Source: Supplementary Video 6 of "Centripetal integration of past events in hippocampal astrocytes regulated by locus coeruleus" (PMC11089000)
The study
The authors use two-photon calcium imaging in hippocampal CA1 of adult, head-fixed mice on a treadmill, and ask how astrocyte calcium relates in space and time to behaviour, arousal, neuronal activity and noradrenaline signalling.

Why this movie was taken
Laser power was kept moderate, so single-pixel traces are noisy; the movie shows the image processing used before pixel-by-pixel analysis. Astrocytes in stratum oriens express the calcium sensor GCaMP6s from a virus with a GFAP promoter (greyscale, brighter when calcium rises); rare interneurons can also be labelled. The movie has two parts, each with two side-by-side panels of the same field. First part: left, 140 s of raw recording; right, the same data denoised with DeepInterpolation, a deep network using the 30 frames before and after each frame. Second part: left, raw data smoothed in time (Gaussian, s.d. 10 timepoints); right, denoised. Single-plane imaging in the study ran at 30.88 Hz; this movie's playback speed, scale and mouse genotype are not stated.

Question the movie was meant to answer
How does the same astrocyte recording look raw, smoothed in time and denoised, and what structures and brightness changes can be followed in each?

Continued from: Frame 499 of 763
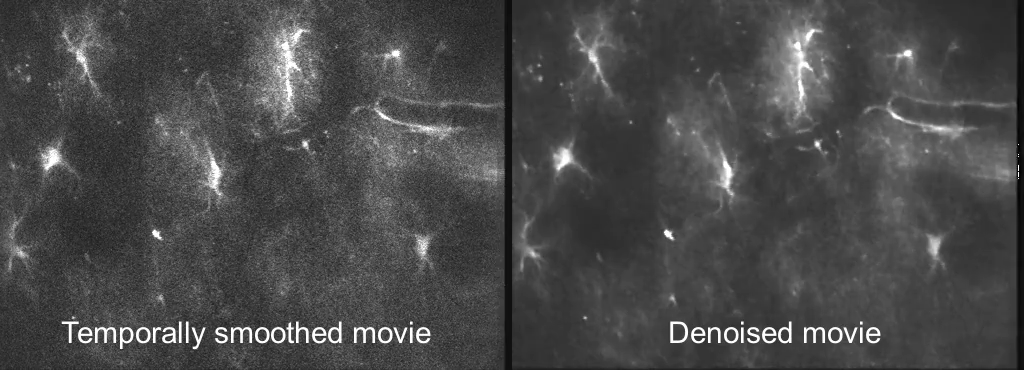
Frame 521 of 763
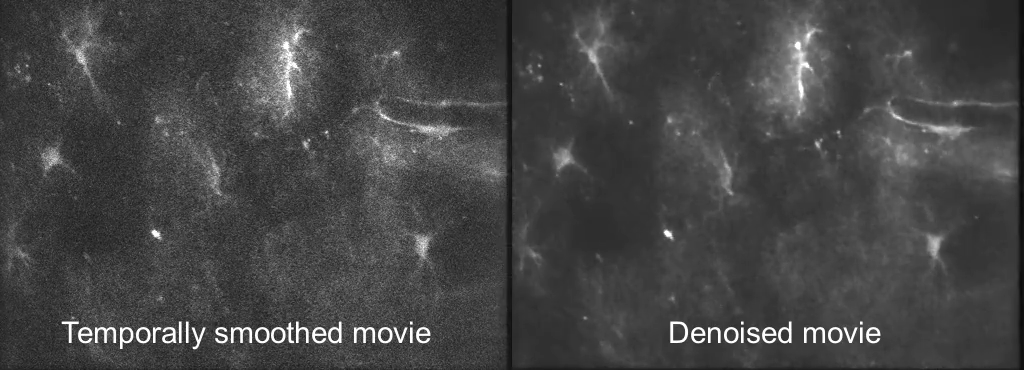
Calcium recovery now reaches the late-recruited somata in the replayed event. The mid-field soma fades step by step to a thin remnant, while its already weakened haze changes much less. The left soma, left-edge cell and upper-right cell dim over the same period. A smooth decline in separate cells, with the lower-right soma and the bright compact spot near it steady, fits calcium pumping after release closes better than light loss. If playback is even, the fall takes about 9 s, much longer than the smoothing window, so filtering did not create it.

The hazy top astrocyte keeps its branch bright, so release there probably continues. Fine processes below the curved strand brighten slightly in both panels, possibly local release. The strand's lower limb, at its maximum when this interval begins, dims toward its bend and keeps only its far stretch bright, as a late endfoot signal would when it clears. The hooked process above the mid-field cell is nearly lost as well; it brightened with the rise, so this is probably recovery, with a focus shift a lesser possibility.

The spot beside the strand dims and loses its short process, so it is not as constant as I suggested and could be a recovering process or leaving focus.

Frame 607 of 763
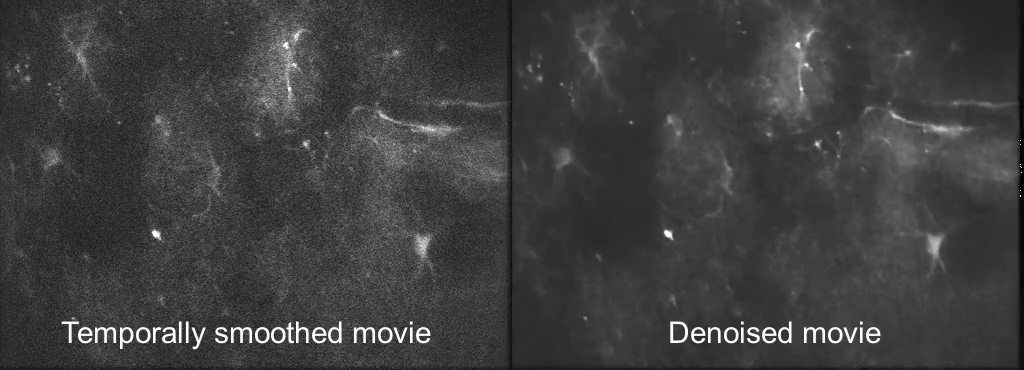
Most astrocytes are settling back toward resting calcium, while the cell beside the curved strand reactivates twice at about half its earlier strength. Its remaining spots first join into a curled loop with the fork, and a faint wedge of soma appears at their base and outlasts them slightly. Then the strand's bend and link brighten, followed within a second or so by the fork and the soma's wedge, and these dim to leave only spots. Temporal smoothing shows both episodes clearly, so they are not network inventions. Soma and fork weaken in similar proportion, so these look like smaller responses of the whole cell rather than events confined to its processes. The bend stays faint during the first, which fits partly separate release sites. However, the upper-right cells, the right-hand strand and thin mid-field processes brighten with the second as the field shifts sideways, so a weak shared trigger, with movement adding to it, is likely.

Meanwhile the left soma fades and regains only a little, the left-edge cell is lost, and the top astrocyte's branch thins within persisting haze, as release there falls behind clearance. The haze below the strand also weakens, consistent with a local event ending.

The persistent spot rejoins the loop, so my suggestion that it belongs to another structure now looks less likely.

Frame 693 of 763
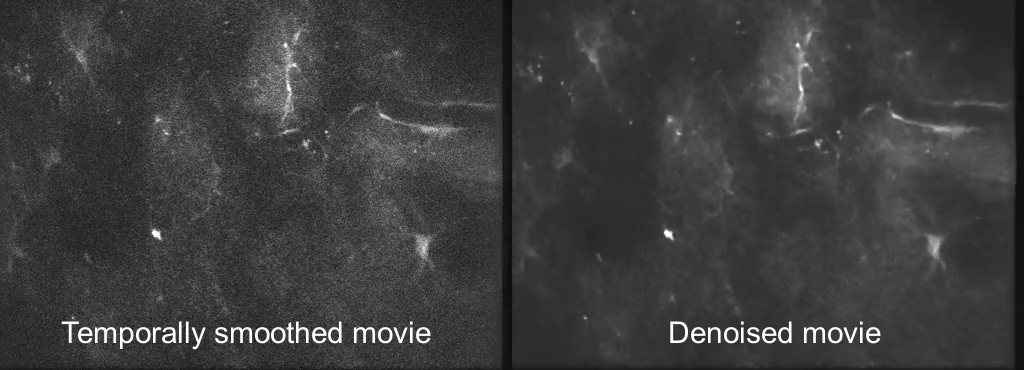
Most astrocytes stay near resting calcium, with two weak events before the hazy top astrocyte probably begins a local rise in its main branch. First, a small patch at the upper edge of the mid-left haze flares and fades without recruiting its neighbours, as a local release event would. Later the left soma partly returns and fades again while the soma and loop beside the curved strand and a small upper-right cell also brighten faintly. The tissue edge moves little then, so a weak shared calcium rise is more likely than movement through focus. The top astrocyte's branch is thin and beaded for most of the interval, then strengthens along its length late on, reaching further toward the lower edge of its territory. A short process there appears first as a faint line and brightens with it in both panels, so the network did not invent it.

Because this is replayed recording, it supports the gradual strengthening I described before the second rise but adds no new event. The surrounding haze does not brighten with the branch, and the tissue edge drifts near the end, so refocusing could contribute to the branch's gain. The lower-right soma stays bright, so the quiet elsewhere is not simply loss of light.

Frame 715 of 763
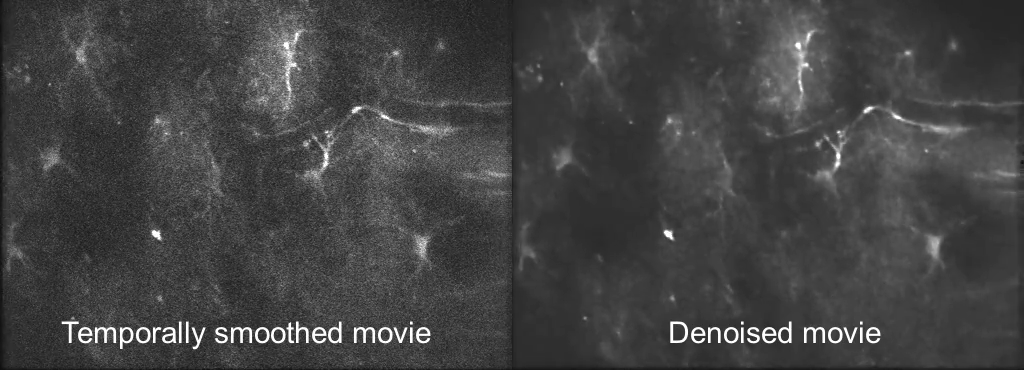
The replayed second calcium rise now begins in the fine processes and in the astrocyte beside the curved strand. Haze around the top astrocyte and in mid-field brightens; the strand's bend, the link and the fork strengthen almost together, while the patch at the fork's base, probably the soma, is still faint and fills last, about 2 s behind. This process-to-soma order is clear in both panels and matches the first rise. The bend and fork differ by less than a second, too little to rank after denoising, and in the first rise the fork led the bend by about 3 s. So the movie does not show release consistently starting near the endfoot; more sensitive process sites answering noradrenaline first would fit both rises.

The left soma, upper-left branches and left-edge cell brighten slightly later, consistent with a shared trigger and cell-specific delays.

Brain movement overlaps the onset: the field shifts sideways as the link appears, and the lower-right soma narrows, so the bend's sharp gain may be partly refocusing. The fork and its base keep brightening afterwards, while that soma changes little, so refocusing alone is unlikely. The hazy top astrocyte's branch gains overall, but the short process below it is replaced by a longer, thinner one, so some of its change is probably focus.

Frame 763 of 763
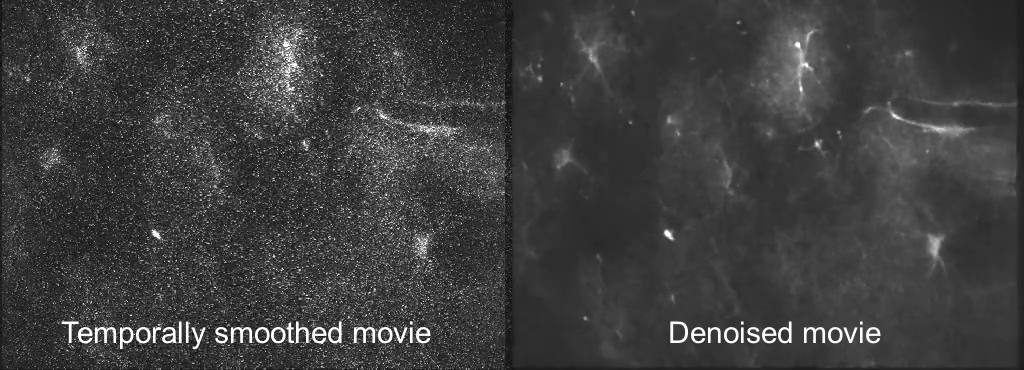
The replayed second calcium rise runs its full course, passing from the astrocyte beside the curved strand to later cells before most recover. In the first cell, the soma and fork brighten and a loop of processes appears; then the link, soma and fork fade in turn, leaving a spot. The left soma peaks as the first cell declines, while the mid-field cell brightens along its branches and its soma stands out last. Its haze has already thinned by then, so the soma lags its processes in both rising and falling. Both somata then fade together, as expected if release closes and pumps clear calcium.

The top astrocyte extends bright side branches at its peak, but its branch then falls over about the same time as the other somata, so its release does not last clearly longer in this event, although it remains the brightest cell. A soma at the right margin shows briefly while the field is displaced. The first cell's loss, as the strand's limbs separate and the lower-right soma sharpens, again probably includes refocusing.

The smoothed panel turns grainy in its last second or so, probably because its averaging window runs out of frames; the denoised panel shows the somata fading before that, supporting real recovery.

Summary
Astrocytes raise calcium over seconds, mainly through IP3-driven store release known from other work, and pumps then lower it. This recording probably caught two shared rises. If playback is even, each movie frame is about 0.4 s. Calcium was low at frame 75. It rose in fine processes across many astrocytes by frame 115, then entered somata at different times (frames 117–147). Process haze thinned by frame 157 while somata stayed bright, and most cells had recovered by frame 223, roughly 45 s after onset. Smaller events followed: the astrocyte beside the curved strand responded twice more at about half strength, its soma included (near frames 205 and 240). The second time, several other cells brightened weakly during a large sideways displacement of the brain. A second shared rise (about frames 361–417) began in haze and in that cell again, and was less than half as large in the mid-field and left somata. From about frame 420 the recording replays, about 344 frames later (rises at 459–521 and 705–763), adding no new events. Arousal-linked noradrenaline is a plausible trigger, but behaviour is not shown. Brain movement probably contributed to some appearances and losses.

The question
The movie answers this clearly for visible structure and partly for timing. In raw data, only bright somata, the thickest branches, the strand and broad haze rise above photon noise (frames 157, 399). Temporal smoothing reveals branches, curled processes and small somata, with residual grain (frame 499). Denoising shows the same structures more cleanly, including faint haze and puncta, and the same rises and falls. In a dark patch, pixel-to-pixel variation falls about fivefold with smoothing and about tenfold with denoising, on the movie's display scale. The agreement suggests the network did not invent the main events. In the last second or so smoothing becomes grainy, probably because its window runs out, while denoising stays clean. Both methods blur exact onsets, neither removes focus shifts, the brightest somata saturate on display, and no independent ground truth tests the faintest details.

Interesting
Processes led somata in at least two cells and in both rises: by about 2 s beside the strand and by about 5 s, then 3 s, in the mid-field cell, whose soma also outlasted its haze (frames 115–173, 367–417). In cortical astrocytes of running mice, processes lead somata by a median of about 5 s (PMC10278990). This could reflect inward spread, or slower filling and clearance of a bulkier compartment. Confidence is moderate to high for the order, low for the cause. Fast volumetric imaging with a calcium-independent marker, with and without IP3R2, would test it.

The curved strand is not constant. Its lower limb peaked late in both rises (near frames 155 and 401), while its bend followed the fork by about 3 s in the first rise but brightened almost with it in the second. If the strand is endfoot, its calcium may be timed separately from the soma; endfoot calcium is known to be uneven in cortex (PMC7758506). Confidence is low, because the bend flared when the brain was displaced. Vessel dye, vessel-diameter measurement and a structural marker would help.

The hazy top astrocyte outlasted the other cells after the first rise but not clearly after the second, while the lower-right cell barely responded (frames 157, 399, 763). Different receptors, stores or pumps could explain this, though sensor level could contribute and the lower-right cell could be one of the rare labelled interneurons. Confidence is moderate for the contrast, low for cause. Repeated noradrenaline stimulation with alpha-1 blockade, followed by cell-type staining, would test it.

